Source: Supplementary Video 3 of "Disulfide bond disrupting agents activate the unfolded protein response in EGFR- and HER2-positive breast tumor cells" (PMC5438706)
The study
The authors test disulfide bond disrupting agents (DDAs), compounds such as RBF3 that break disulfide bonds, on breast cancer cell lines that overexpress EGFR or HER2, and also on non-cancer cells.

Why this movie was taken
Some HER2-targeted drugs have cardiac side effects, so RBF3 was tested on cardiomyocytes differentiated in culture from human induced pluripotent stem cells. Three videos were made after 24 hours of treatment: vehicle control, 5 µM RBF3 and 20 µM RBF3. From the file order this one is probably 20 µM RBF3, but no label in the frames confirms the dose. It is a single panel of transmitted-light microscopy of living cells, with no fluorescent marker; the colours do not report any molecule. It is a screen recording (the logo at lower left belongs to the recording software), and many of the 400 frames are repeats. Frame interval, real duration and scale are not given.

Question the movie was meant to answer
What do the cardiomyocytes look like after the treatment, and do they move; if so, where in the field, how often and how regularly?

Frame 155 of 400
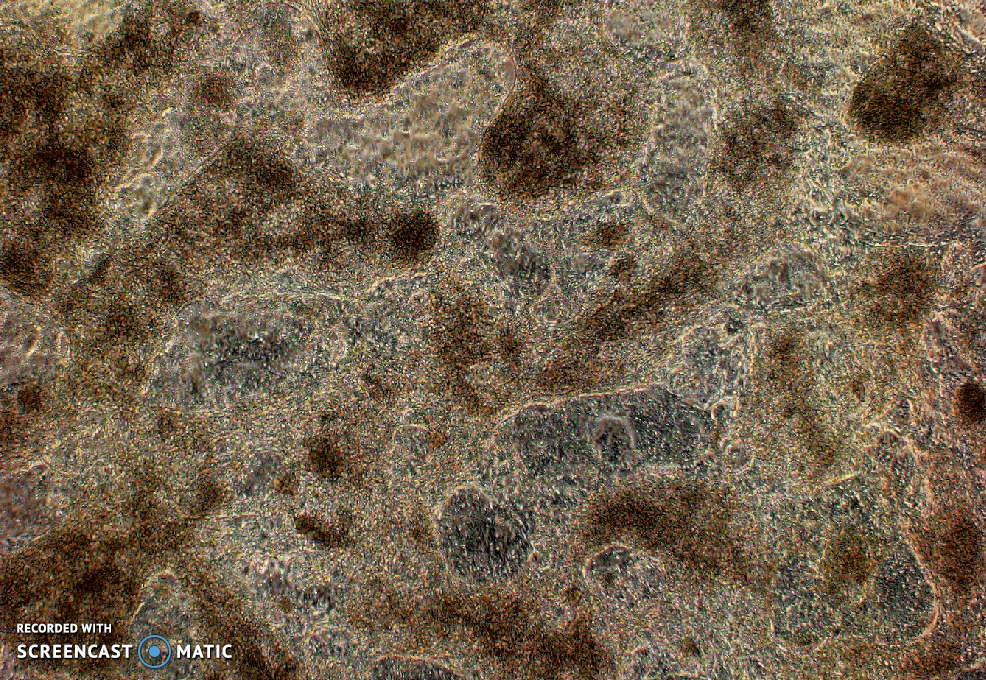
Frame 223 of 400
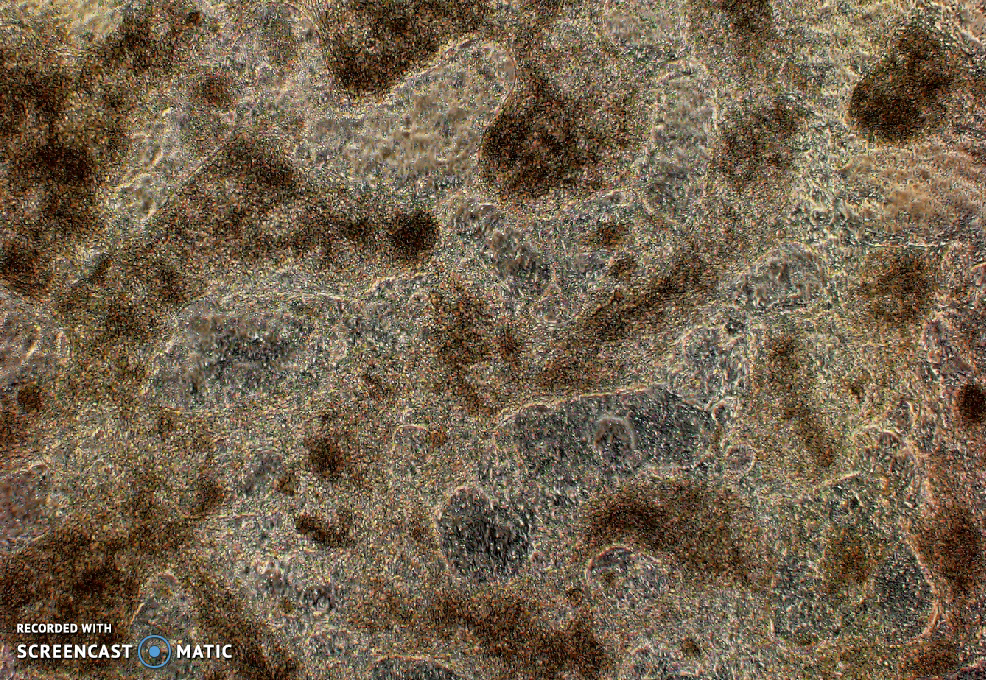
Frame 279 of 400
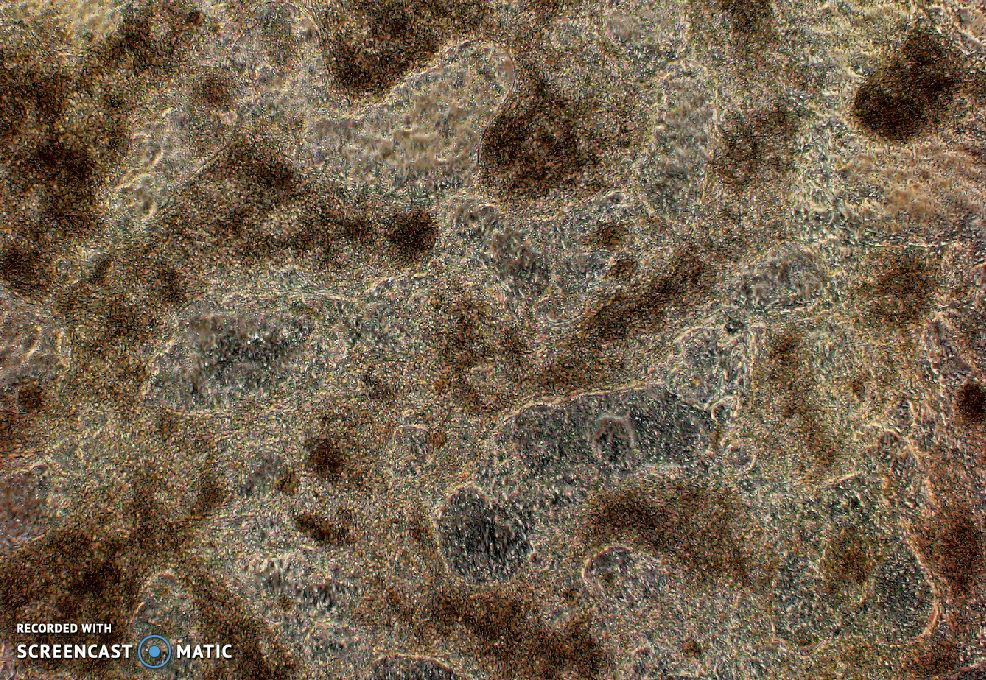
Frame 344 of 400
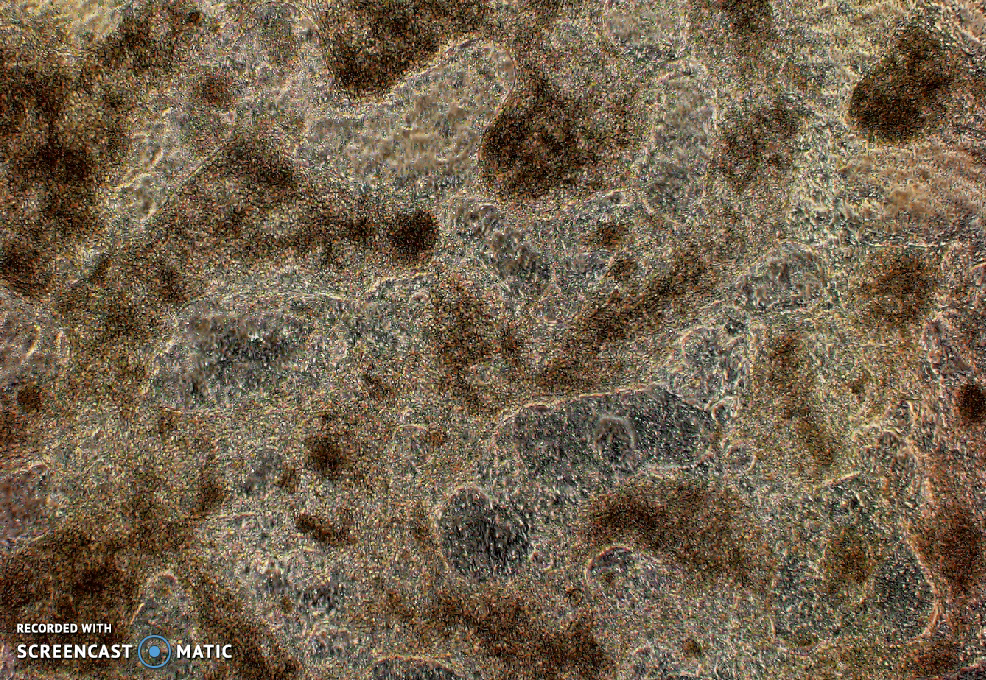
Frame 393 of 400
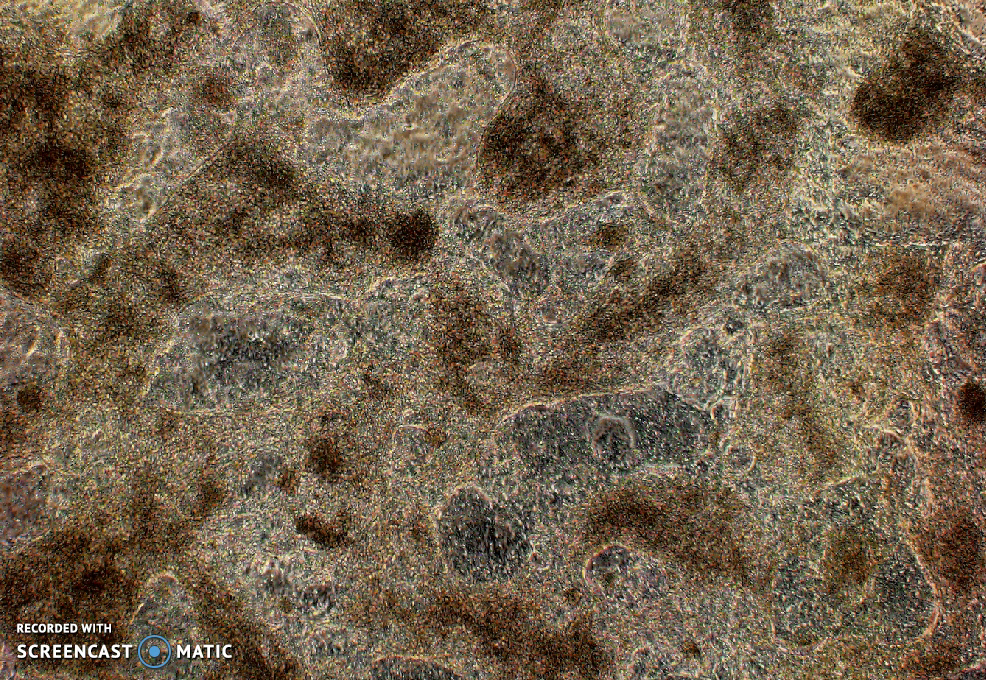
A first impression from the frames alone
The centre and edge are locked 3:4, and the same group repeats about every 69 frames. The notes time the mound's contractions near 112, 133, 151 / 181, 202, 220 / 250, 268, 288 / 320, 339, 359 / 389. Group starts are 69, 69, 70 and 69 frames apart, the span of four edge beats, so two freely drifting pacemakers are unlikely. In the first two groups the beats close up (21 then 18 frames), and the pause of about 30 frames is shorter than two of the last interval. Both are classic signs of Wenckebach block. The later groups (18 then 20, 19 then 20) are not classic, so the delay pattern may change while the ratio holds. Block is an inference from movement, since no voltage is recorded. Two weakly coupled oscillators locked 3:4 remain possible.

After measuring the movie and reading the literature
Heart-cell patch skips beats in a counted pattern
In one dish of stem-cell-derived heart cells, the centre follows a clock-like left-hand region with a lag that grows beat by beat, then misses one beat and starts again (five misses of 22 beats); one border in the untreated dish does much the same, so the drug need not be the cause.

What cannot be tested here comes first. The file shows movement, not voltage, and nobody paced the cells, so conduction block cannot be told for certain from a slower centre entrained by a faster edge.

What is seen is clear. The left edge of this sheet is a clock: a beat every 17.31 frames, 22-23 in a row, none missed. The centre contracts a little later after each left beat, then misses one, and its next beat is early again. With an arbitrary zero, the lags run 3.8, 4.7, 5.4, 7.1; -3.3, -1.3, -0.6, 1.1; -3.6, -1.4, 0.6; -3.0, -1.4, 0.6; -2.8, -1.6, 0.6; then -3.8. The lag grows at 12 of 12 steps, with five missed beats. In an unselected central box, 58 of 70 overlapping tiles show the 69-frame spacing. Shuffling the centre's own intervals rarely reproduces so constant a restart (p=0.0001; p=0.0019 with groups kept). A linear mixture of the neighbouring movements does not predict the centre.

The reader's claim stands in part. The 3:4 ratio holds in three groups from about frame 183; the group before it is four beats in five clock cycles, because the reader lost its first beat. That early length is less secure: 17 of 37 tiles fall within two frames of five cycles. The closing-up of beats is not confirmed, but lag growth, which the reader doubted in later groups, is present in all five.

I favour Wenckebach-type failure at a weak junction (0.6) over an entrained central pacemaker (0.32). In two central tiles the restart is similar after a 24- and a 30-frame pause; in mid-right tiles it is two to three frames earlier, which weakens this clue. The steps are about equal and there is no fixed lag at which beats fail, so it is not the textbook form.

The drug need not be involved. Figure 7A identifies the three doses. In vehicle, at one border, beats drop in groups of about 5, 4, 8 and 6 clock cycles; five pauses in a sampled tile restart at one phase (p=0.00085), as do 27 of 42 tiles. Other vehicle regions simply run independently. The 5 µM field is mostly uniform. One field per dose allows no dose claim.

The paper says beating rate was unchanged and plots no rhythm. Group beating is a nineteenth-century finding (abstract); the nearest paper opened shows N:M locking in paced hiPSC spheroids. What is left as new is a spontaneous, label-free case inside one human sheet.

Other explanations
1) Slow central pacemaker entrained by the left (forced oscillator, 3:4). For: vehicle has autonomous domains at 13.86, 14.6, 15.86 frames with phases drifting through the whole cycle; it predicts the same growing lag and slip. Against: only the similar reset after a short and long pause, itself not uniform. Mutual coupling is less likely, since the clock shows no modulation. 0.32.
2) Freely drifting pacemaker. Against: start phases R=0.992, shuffle p=0.0001/0.0019. <0.03.
3) Recording artefact. Against: left tiles stay regular through every central pause. <0.02.
4) Sum of neighbouring movements. Test run: linear prediction of the centre from left, right, or both fails on held-out half (R2 -0.14, -1.22, -3.76), while the same method predicts a left tile at 0.97. Limitation: linear, fixed lags. In vehicle the border is slightly predicted by the 15.86 domain (R2 0.23), not by 13.86 or both (-0.44, -0.47), so some mixing there is possible. 0.04.
5) Electrical 1:1 with mechanical failure of every fourth/fifth beat. Against: lag grows before each miss. Untested without voltage. 0.03.
6) RBF3 effect on rhythm. Against: vehicle has the same kind of grouping. For: the slowest and most divided field is the 20 µM one. One field per dose: 0.15.

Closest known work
Nearest opened: PMC12900431 (passages): optogenetically paced HEK/hiPSC-CM spheroid pairs with N:M entrainment and phase resetting under voltage imaging. Same: integer locking of a human iPSC heart-cell follower to a driver. Differs: engineered pair and imposed pacing. Left as new: the driver is spontaneous and inside one unmanipulated sheet, with growing lag and counted misses in 20 µM and a similar border in vehicle.
PMC3123623 (opened): cardiomyocytes joined through fibroblasts conduct slowly and at times lose synchrony; no counted groups in passages read.
PMC9299844 (opened): uniform voltage can underlie patchy movement in hiPSC-CM sheets, a caution against reading electricity from motion; there complexity repeats every cycle, here whole beats go missing.
PMC5339708 (opened): pacemaking and propagation maps in hESC-CM sheets; no Wenckebach passage found.
PMC4452796 (opened): several activation sites in rat monolayers; no Wenckebach passage found.
PMC4722014 and PMC11604727 (not opened; abstracts): clinical multilevel block with Wenckebach groups; group beating dates from Luciani 1873 in frog heart.
In 9 searches I saw no report of spontaneous Wenckebach groups in hiPSC-CM sheets; older chick-heart culture work is recalled, not checked.

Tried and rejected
3:4 locking over all of 111-393: rejected, the group from ~97 is 4 beats per 5 clock cycles. 'Beats close up': not confirmed. A second stage of block on the right: dropped from the claim, 1 drop only. Direct phase-locking of the right region and upper-right mound to the left: not significant (R 0.30, p 0.22; R 0.24, p 0.54). The all-beat Rayleigh test is only moderate for the centre (R 0.51, p 0.0085). Motion maps by beat class did not locate the line of block. A check's tile list was filtered for tiles with several pauses, so I replaced it with the unselected count in a check: 12 of 70 central tiles do not show the late spacing, and half do not give 18 beats. Some tiles' PC sign picks relaxation, so their absolute lags are unusable (x220,y150; x240,y260). Vehicle border box was chosen after seeing the traces; inside it 36 of 42 tiles show four or more pauses, but only 27 of 42 restart at the same clock phase (R>0.9), and in those 428 of 463 within-group intervals exceed the clock period. Vehicle centre and top-left domains are not locked to the clock (R 0.14, 0.28), so locking is not general. A low-centre 5 µM tile (280,260) had gaps with poor signal and is not interpreted.

